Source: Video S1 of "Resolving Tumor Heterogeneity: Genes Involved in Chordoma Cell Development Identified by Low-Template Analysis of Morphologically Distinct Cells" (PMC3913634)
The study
Chordoma, a malignant bone tumour of the axial skeleton, contains cells of very different shape. The authors compare these cell types in human chordoma cell lines by live imaging, genomic copy number and gene expression.

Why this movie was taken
To follow individual cells of MUG-Chor1, a line from a human sacrococcygeal chordoma (passage 30), untreated, in a 6-well plate. Cell-IQ imaging, 10x objective, one image every 30 min. The greyscale images look like phase contrast (not stated); no fluorescent marker is described. The authors sorted cells into three classes: small without vacuoles; intermediate with at least one vacuole; large 'physaliferous', with total vacuole area estimated to be at least that of the nucleus. One field is shown in the first and last frames; four positions were analysed in the study. The caption says seven days, but 276 frames at 30 min would be about 138 h, so the exact span is unsure. No clock or scale bar is visible; the printed text is only the cell line name and 'Cell-IQ'.

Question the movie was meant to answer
What does each cell do over several days (divide, die, change its vacuoles or shape, or stay the same), and does this differ between classes?

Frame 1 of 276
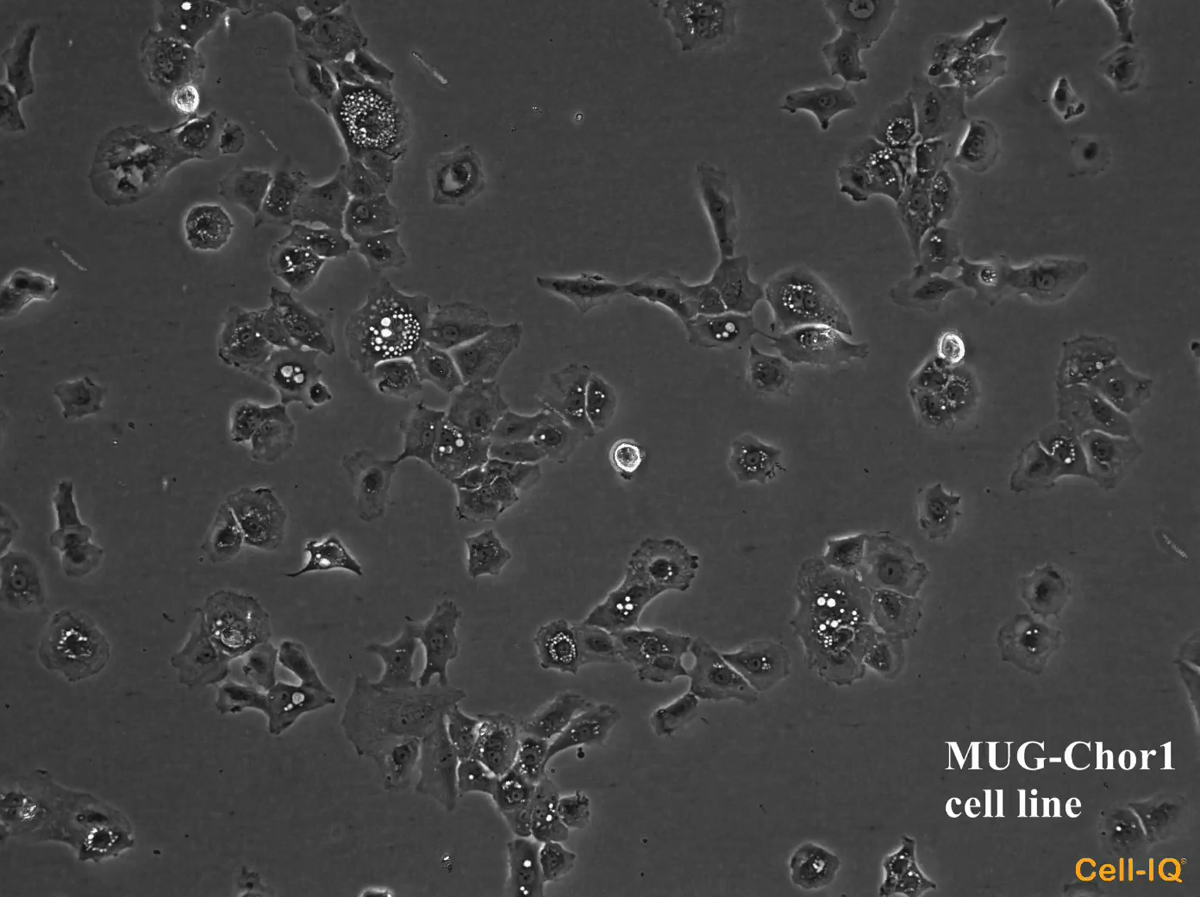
MUG-Chor1 is a self-renewing chordoma population growing as attached sheets and single cells, and all three of its morphological classes already coexist here before any change can be followed. Chordomas are thought to arise from notochord remnants, and their vacuolated physaliferous cells recall notochord cells, whose large fluid-filled vacuoles stiffen the embryonic axis; what the vacuoles do in the tumour is less clear. The unlabelled image cannot identify the contents of the bright, round inclusions: vacuoles fit, but some of the smaller ones could be lipid droplets.

The cells are well spread and far from confluent. Many join in epithelial-like islands with close, straight borders, while others are isolated or stretched into spindles, leaving ample free substrate for division and migration. Small cells with few or no inclusions sit beside intermediate cells holding a few, and a few large cells are packed with dozens, in one case ringing the nucleus. One broad, flat cell has almost none, so size and vacuolation are not strictly coupled. A few cells are rounded and highly refractile, either in mitosis or detaching to die; only later frames can tell. The movie will test whether these classes are stable types or states that cells pass between, and which ones divide.

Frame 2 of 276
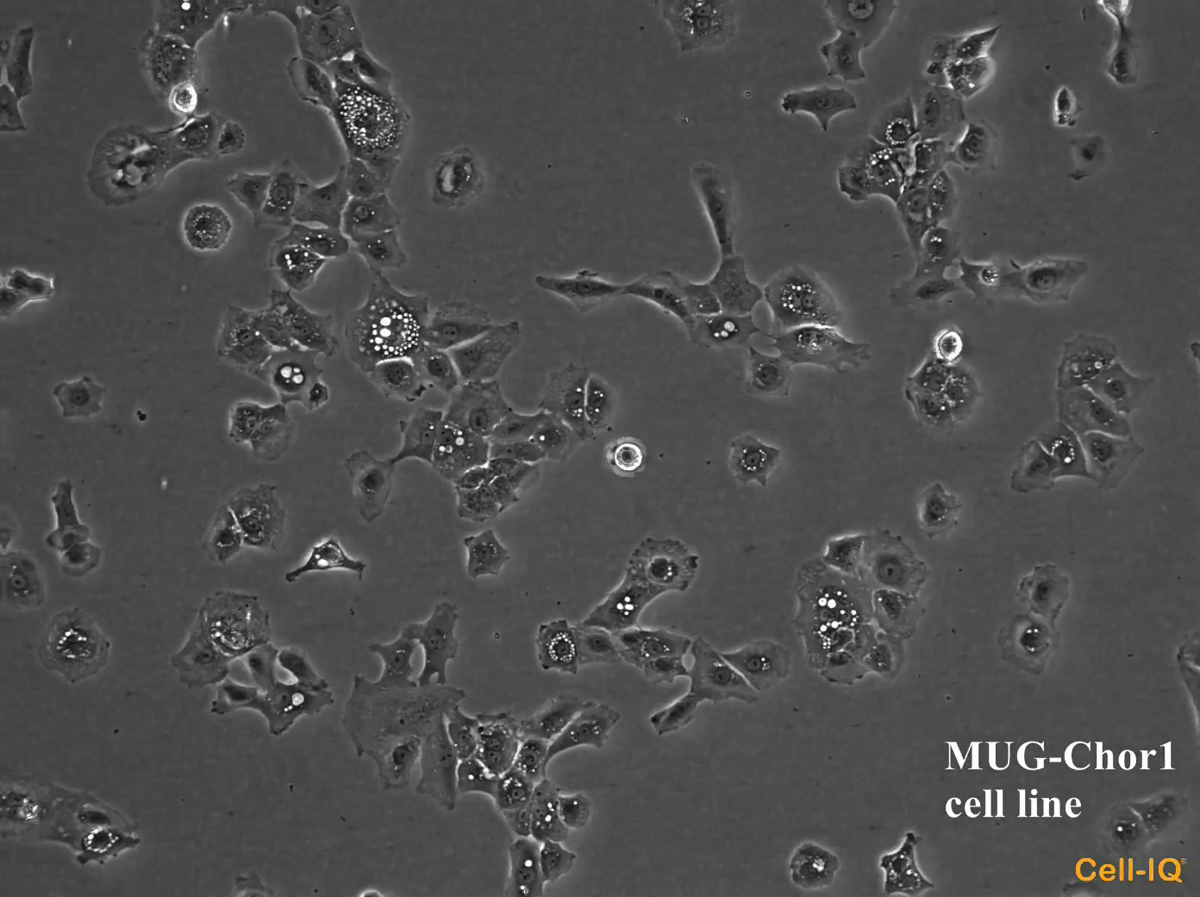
Over this half hour the cells mostly remodel their edges, while their vacuole content and class stay as they were. The most vacuolated cells keep their large inclusions at much the same size and arrangement, and an intermediate cell in the central chain keeps its few big ones. Vacuole filling or loss is therefore too slow to register in one interval here, although small inclusions may shift slightly.

Isolated cells change outline more than those within islands: one small cell swaps a spiky margin for a smoother one, and another near the upper right draws in and becomes more compact. This probably reflects actin-driven protrusion and retraction at free edges, with neighbours restraining cells inside islands.

The refractile round cells stay rounded, and none has visibly produced two daughters. Mitotic rounding often lasts about this long or longer in cultured cells, so mitosis and death both remain possible.

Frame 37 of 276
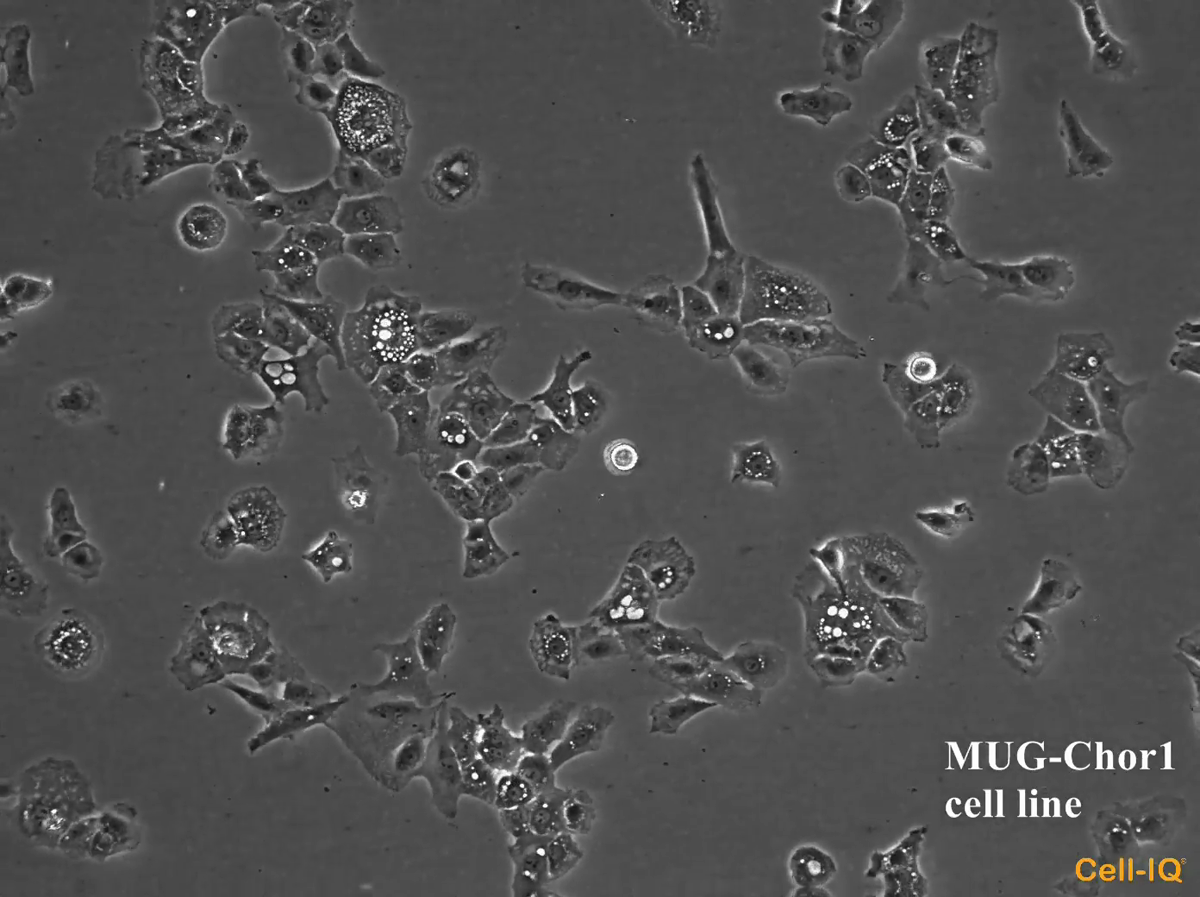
Some intermediate cells enlarge their vacuoles over these roughly 17 hours, evidence that class can be a changing state. The cell annotated as developing a "signet ring" shape goes from a few compact inclusions to larger, closely packed ones that stay separate, so fluid import is more likely than fusion. Vacuoles also enlarge in an intermediate cell of the lower central cluster. By contrast, the upper-left cell annotated as an "intermediate cell developing into large physaliferous cell" still holds few inclusions, and the most heavily vacuolated cells largely keep theirs.

Division is already under way. Within about an hour the refractile ball at upper left cleaves into two touching, bright-edged cells; one spreads and joins two islands, the other settles against the annotated cell. A spindly, inclusion-bearing cell at lower left stays round for at least 4.5 hours, becomes two lobes, then respreads within one outline, so its cytokinesis may have failed. Two other round cells stay rounded almost throughout, making arrest or death likelier.

A small cell touching the "signet ring" cell shrinks to a refractile remnant and disappears, probably dying; whether its neighbour engulfed it is unclear. Motile cells also bridge islands at lower left.

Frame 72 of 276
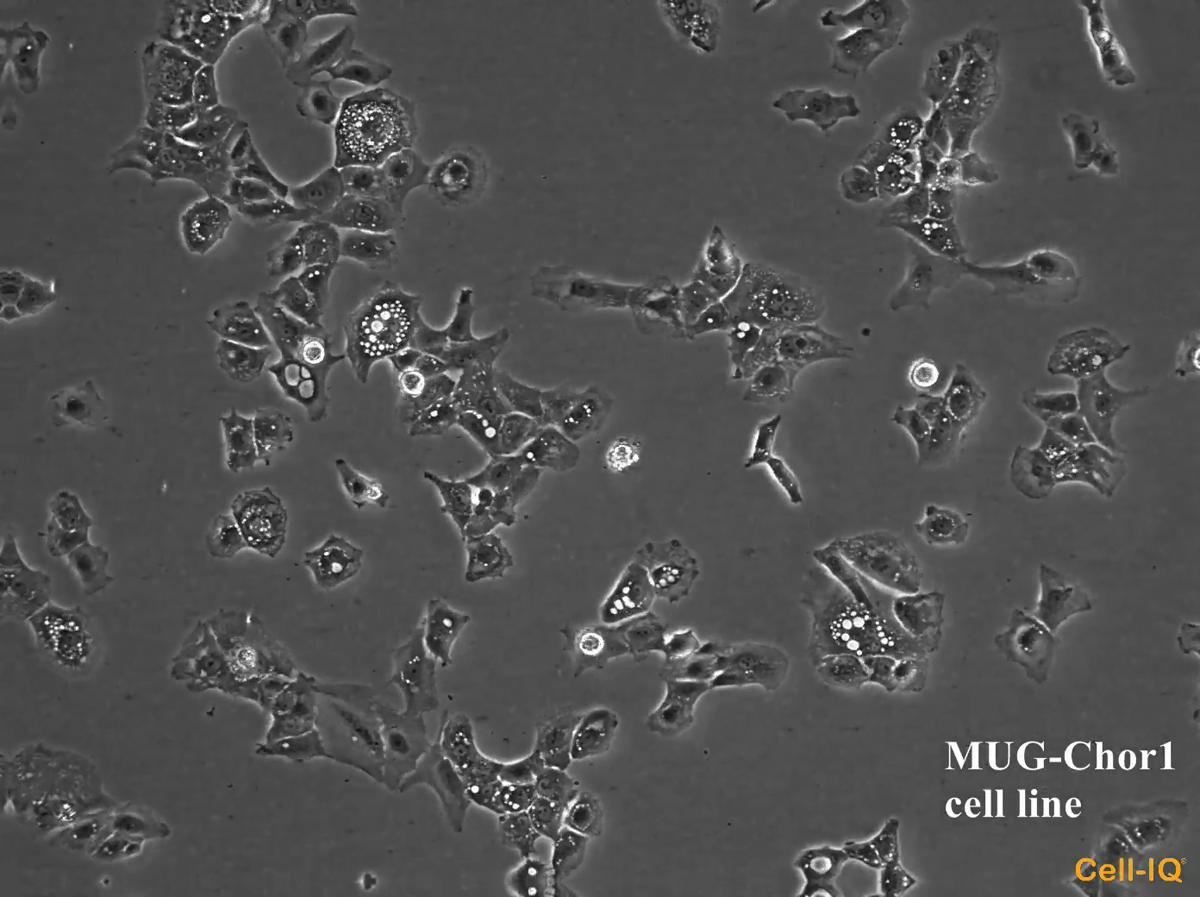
Small cells now supply clear proliferation, and a vacuolated intermediate cell divides too, so holding vacuoles does not block the cycle. That cell, in the central chain, narrows to a bright-edged lens, becomes lobed and within about 2 hours gives two cells that each carry some of its large inclusions, so the vacuoles are shared between daughters. The annotated "dividing small cell" beside a physaliferous cell becomes a ball, shows two touching lobes about an hour later and spreads as two cells soon after. An isolated small cell right of centre does the same, leaving two narrow daughters touching end to end.

Rounding has other outcomes too. One long-rounded cell breaks into a granular, blebbed body, consistent with death. An inclusion-bearing cell at the lower centre rounds and stays so for at least 8 hours without dividing, suggesting arrest or dying. A vacuolated disc-shaped cell at upper left spreads and joins its neighbours.

The two largest vacuoles of the "signet ring" cell grow by more than half in projected area and turn greyer, but stay separate with a smaller third between them, so swelling explains their growth. That fits fluid vacuoles better than lipid droplets, though focus also affects contrast. The most physaliferous cells keep their abundant vacuoles.

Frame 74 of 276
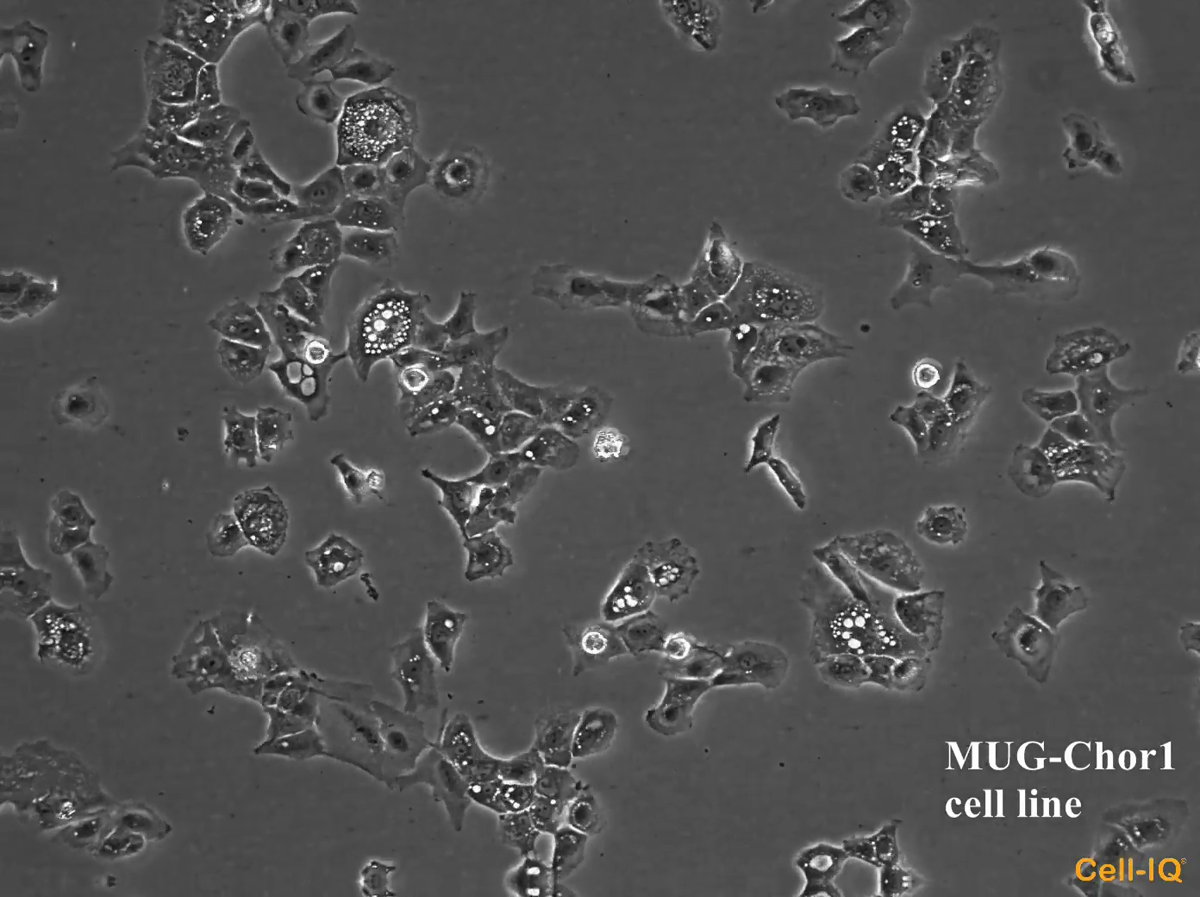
A small cell in the lower central cluster, next to the long-rounded inclusion-bearing cell, rounds up quickly, so detachment and cortical contraction take far less time than vacuole remodelling. It is already drawn in and bright-edged at the start, becomes a refractile ball within half an hour, and stays round at one hour. This could be mitotic entry or early death; division into two daughters would settle it, and none is visible yet. Its long-rounded neighbour has still not divided, which further favours arrest or dying.

The two daughters right of centre remain narrow and joined end to end, so they have not yet respread or separated. The blebbed body near the central chain stays granular and shifts slightly, as expected of a dying, weakly attached cell.

The "signet ring" cell keeps its broad compartments, with a smaller third still distinct between them, so any fusion is incomplete. The physaliferous cells hold their vacuoles.

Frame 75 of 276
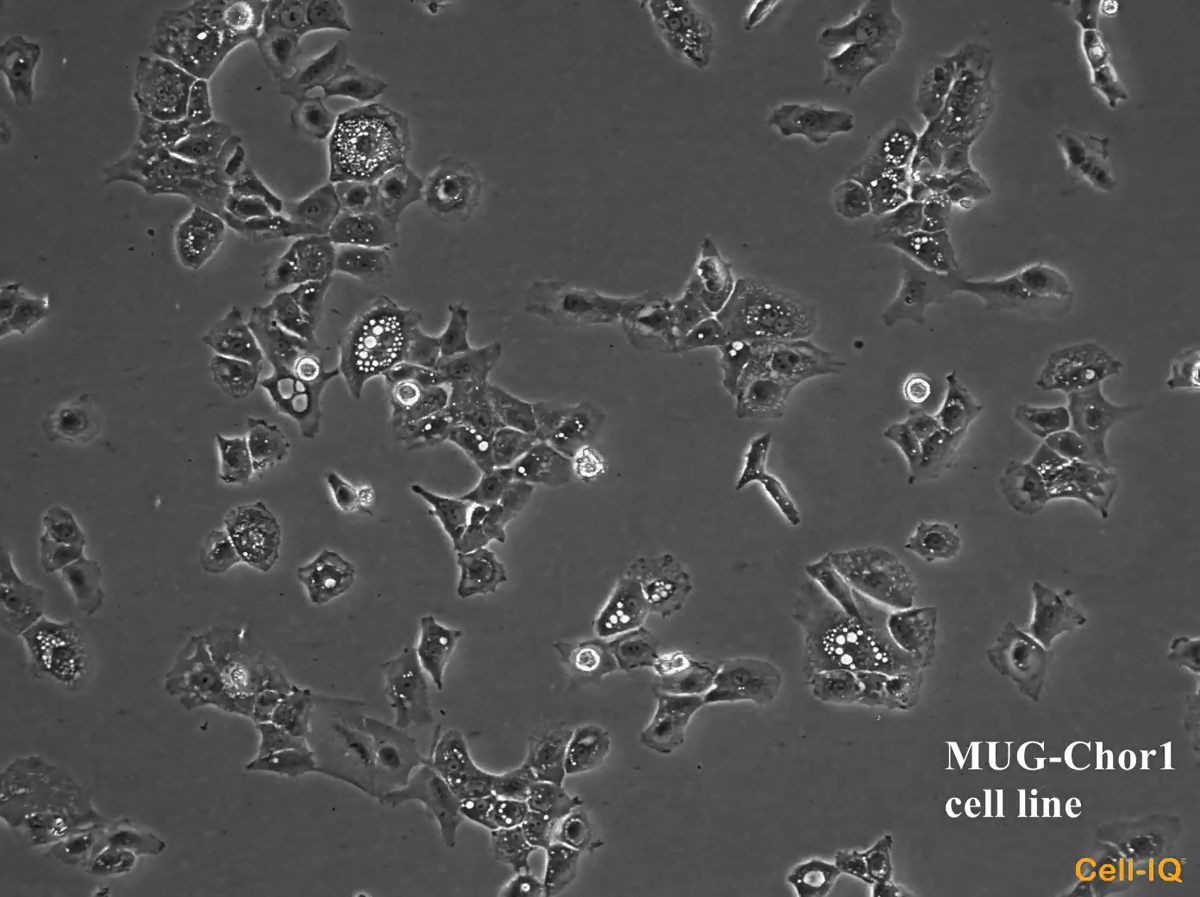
The small cell that rounded up next to the lower central cluster is now leaving its spherical state. Within half an hour its ball has lengthened into an irregular, still refractile body with bright, uneven edges. Elongation an hour or so after rounding fits anaphase and early cytokinesis, when the spindle stretches the cell and an actomyosin ring starts to pinch it. However, no clear furrow or pair of daughters is resolved, so blebbing death or early respreading also remains possible. Its inclusion-bearing neighbour stays round, so the two rounded cells now behave differently.

The granular, blebbed body moves up against the end cell of the central chain, beyond the shift shared by the whole field. It was probably carried there passively, being loosely attached; contact alone does not show engulfment.

The two narrow daughters remain joined end to end. The "signet ring" cell keeps its three compartments and the physaliferous cells their vacuoles, so vacuole remodelling again lags well behind changes in cell shape.

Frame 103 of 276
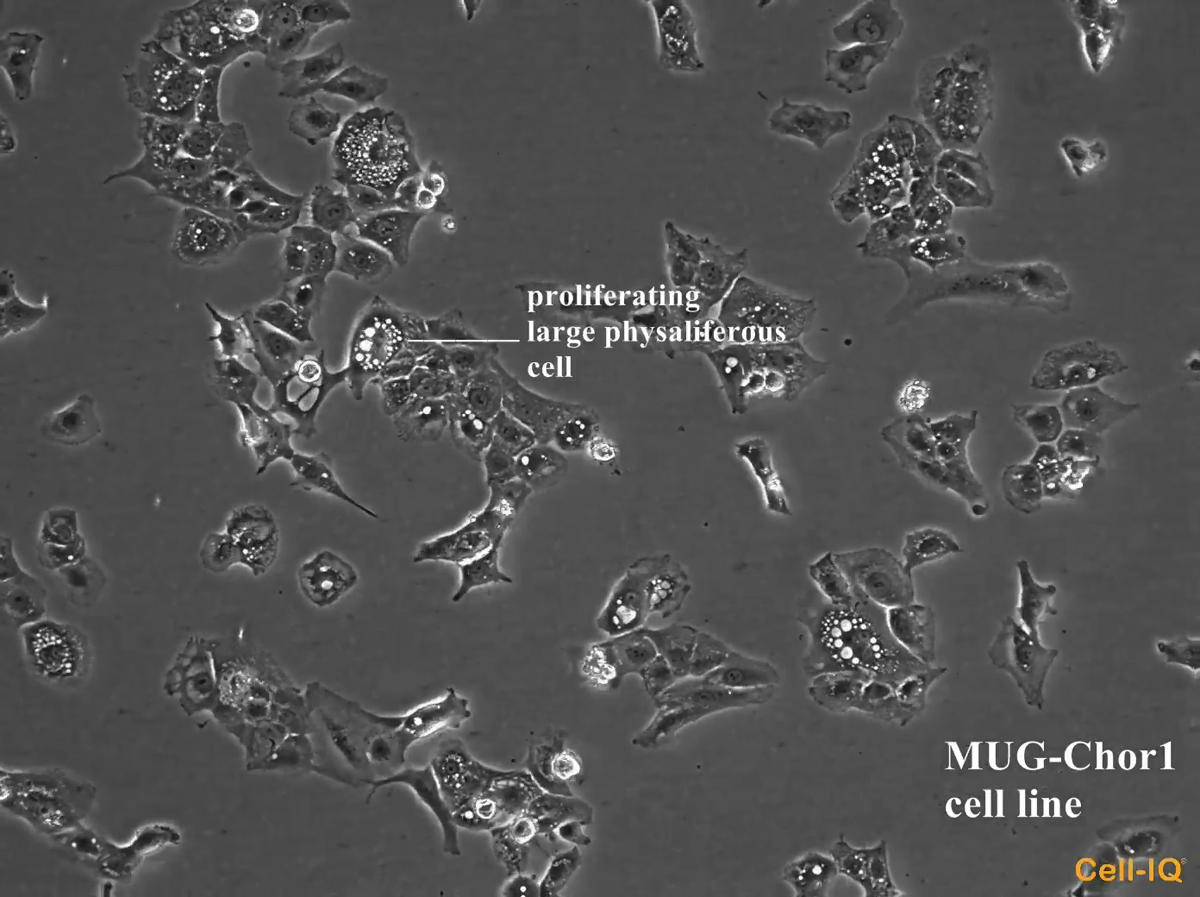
Over these 14 hours an intermediate cell becomes physaliferous, while small cells divide and long-rounded cells disintegrate. At upper left, the cell annotated earlier as developing into a large physaliferous cell goes from a few inclusions to a ring of many small ones around its nuclear region, mostly in the second half, direct evidence that this class is a state a cell can enter. Many small inclusions appearing together suggests new vacuoles filling, not just old ones swelling. The large physaliferous cell in the right-hand island also gains vacuoles, now ringing its nuclear region.

In the lower central cluster, the elongating small cell becomes two dark bodies joined at a waist within an hour, then two narrow cells end to end, as cytokinesis would produce. A ball in the lower central chain likewise becomes two lobes and respreads. By contrast, the inclusion-bearing neighbour stays round for most of the interval, then breaks into a granular, blebbed mass; after more than 20 hours of rounding, this supports the suspected dying course. The round cell right of centre goes the same way earlier.

The cell annotated "proliferating large physaliferous cell" remains spread and vacuolated, so its division is not yet visible. The two narrow daughters shorten into one bar without a clear boundary, leaving their final separation uncertain.

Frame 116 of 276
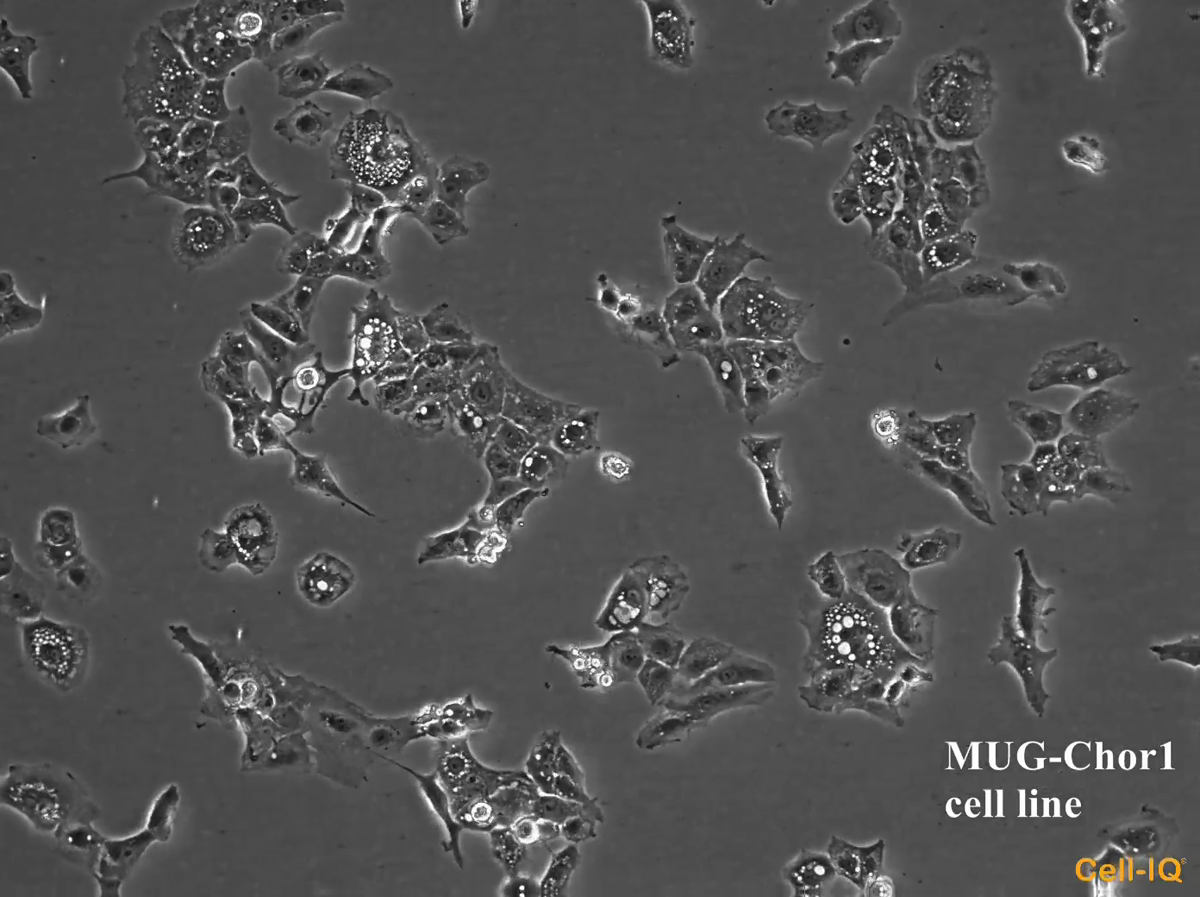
Small cells now go through a burst of probable divisions, several completing within these 6.5 hours, while the large physaliferous cells keep their vacuoles. Beside the densely vacuolated cell at upper left, two small touching balls already present flatten into two narrow cells pointing apart within about 2 hours, as daughters rebuilding adhesions would. Below it, another cell rounds for about 3 hours, then becomes two narrow, parallel, bright-edged bodies. In the lowest central cluster, a round cell elongates, becomes a paired body and respreads within about 3 hours.

Rounding at the lower tip of the central chain lasts about 4 hours before the cell becomes lobed; late cytokinesis and blebbing death both fit.

The upper-left cell that recently filled with small vacuoles gains more of them, so it is settling into the physaliferous class. The annotated "proliferating" physaliferous cell remains spread and vacuolated throughout, so its proliferation is still not visible.

The blebbed mass in the lower central cluster gives way to a pointed, attached cell area holding refractile bodies. Either a neighbour is taking up the remains or the cell is recovering, so its death is not certain.

